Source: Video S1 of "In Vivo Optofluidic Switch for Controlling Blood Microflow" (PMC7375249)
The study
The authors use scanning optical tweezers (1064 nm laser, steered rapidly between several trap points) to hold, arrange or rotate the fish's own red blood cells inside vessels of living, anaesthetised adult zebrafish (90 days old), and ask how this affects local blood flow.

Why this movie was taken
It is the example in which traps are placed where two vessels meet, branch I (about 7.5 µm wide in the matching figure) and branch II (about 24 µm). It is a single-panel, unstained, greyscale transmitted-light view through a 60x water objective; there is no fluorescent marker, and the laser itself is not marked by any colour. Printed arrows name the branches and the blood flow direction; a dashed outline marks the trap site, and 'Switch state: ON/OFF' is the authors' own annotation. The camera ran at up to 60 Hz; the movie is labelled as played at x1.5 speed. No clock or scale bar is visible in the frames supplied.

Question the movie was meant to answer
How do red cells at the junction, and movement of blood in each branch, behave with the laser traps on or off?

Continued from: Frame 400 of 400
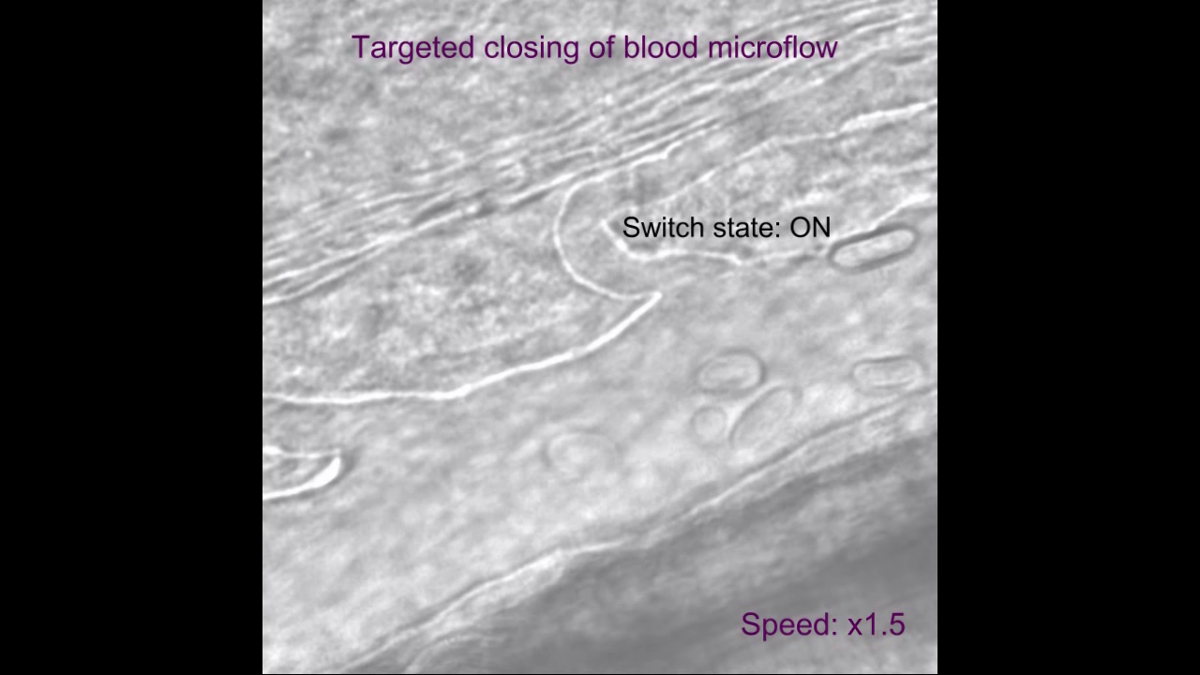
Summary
Branch I, about one red cell wide, drains into the wider branch II. Its red cells bend to fit the narrow curve, and a few cells held optically across its mouth can dam it while branch II flows past. Times are frame numbers; frames advance by one, two or three camera intervals in turn, and no clock is visible.

At frame 1 red cells crowd the mouth. Most leave together at 42–48, while the label still reads "OFF", and the last creeps out by 61–66. After a cell-free delay, branch I delivers cells again from about 90. Traps rebuild the plug from 134, but cells leak past until a branch II cell fills the spur-side gap at about 147. From then to 370 a chain blocks the branch, with others stacked behind it. The chain is dynamic: drag probably pulls cells from its downstream end (about 192, 278 and 291), the held cells rearrange, and at about 315 another cell is captured from branch II. Branch I creeps forward late on. The chain slides from 369 and is swept out by 375, and branch I's cells follow at once, crowding briefly at the exit without jamming.

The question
The movie answers this partly: clearly for red cells, less so for plasma. "OFF" appears to mean branch I closed with traps on, and "ON" open with traps released, though the laser itself is never visible and the labels are not exact: the first plug leaves well before "ON", and early in the second "OFF" cells still leak. With the plug complete, red cells span the junction and branch I nearly stalls (147–370; shown at 265). After each clearance branch I again drains into branch II (90–134, 375–393). Branch II exchanges cells throughout, so the block is local. One closure seen forming and two clearances support optical, reversible control. Allowing for the uneven steps, branch II cells advance by medians of very roughly 6 to 8.5 µm per camera interval (scaled from the vessel's stated width), with overlapping ranges and no consistent difference between states. Plasma flow in branch I and complete closure were not measured.

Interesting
1. A red cell that left branch I at 381, after release, lingers at the downstream lip (383–398), then creeps away. It could have weak endothelial contact, perhaps where the wall was altered by trapping, or sit in very slow near-wall flow. Lingering dominated by cell–cell and cell–wall interactions is known at diverging bifurcations (PMC11480766); this junction converges. Contact is moderately likely. Compare dwell times at untrapped junctions and after laser exposure without trapped cells, using labelled endothelium and depth imaging.

2. Branch I advances behind the plug without visible cell loss (350–365), suggesting that plasma leaks past a barrier to red cells. I am moderately sure; an unseen cell loss could also explain it. An injected fluorescent plasma tracer and faster imaging would test this.

3. Open branch I receives red cells intermittently: none at 66–87, many at 90–120, none again at 123–129, and sometimes in pairs (392). An upstream bifurcation may share cells unevenly between vessels, as known from artificial networks (PMC6941945). The intermittency is fairly certain, the cause a guess. Count labelled red cells upstream alongside heartbeat, in fish never trapped.

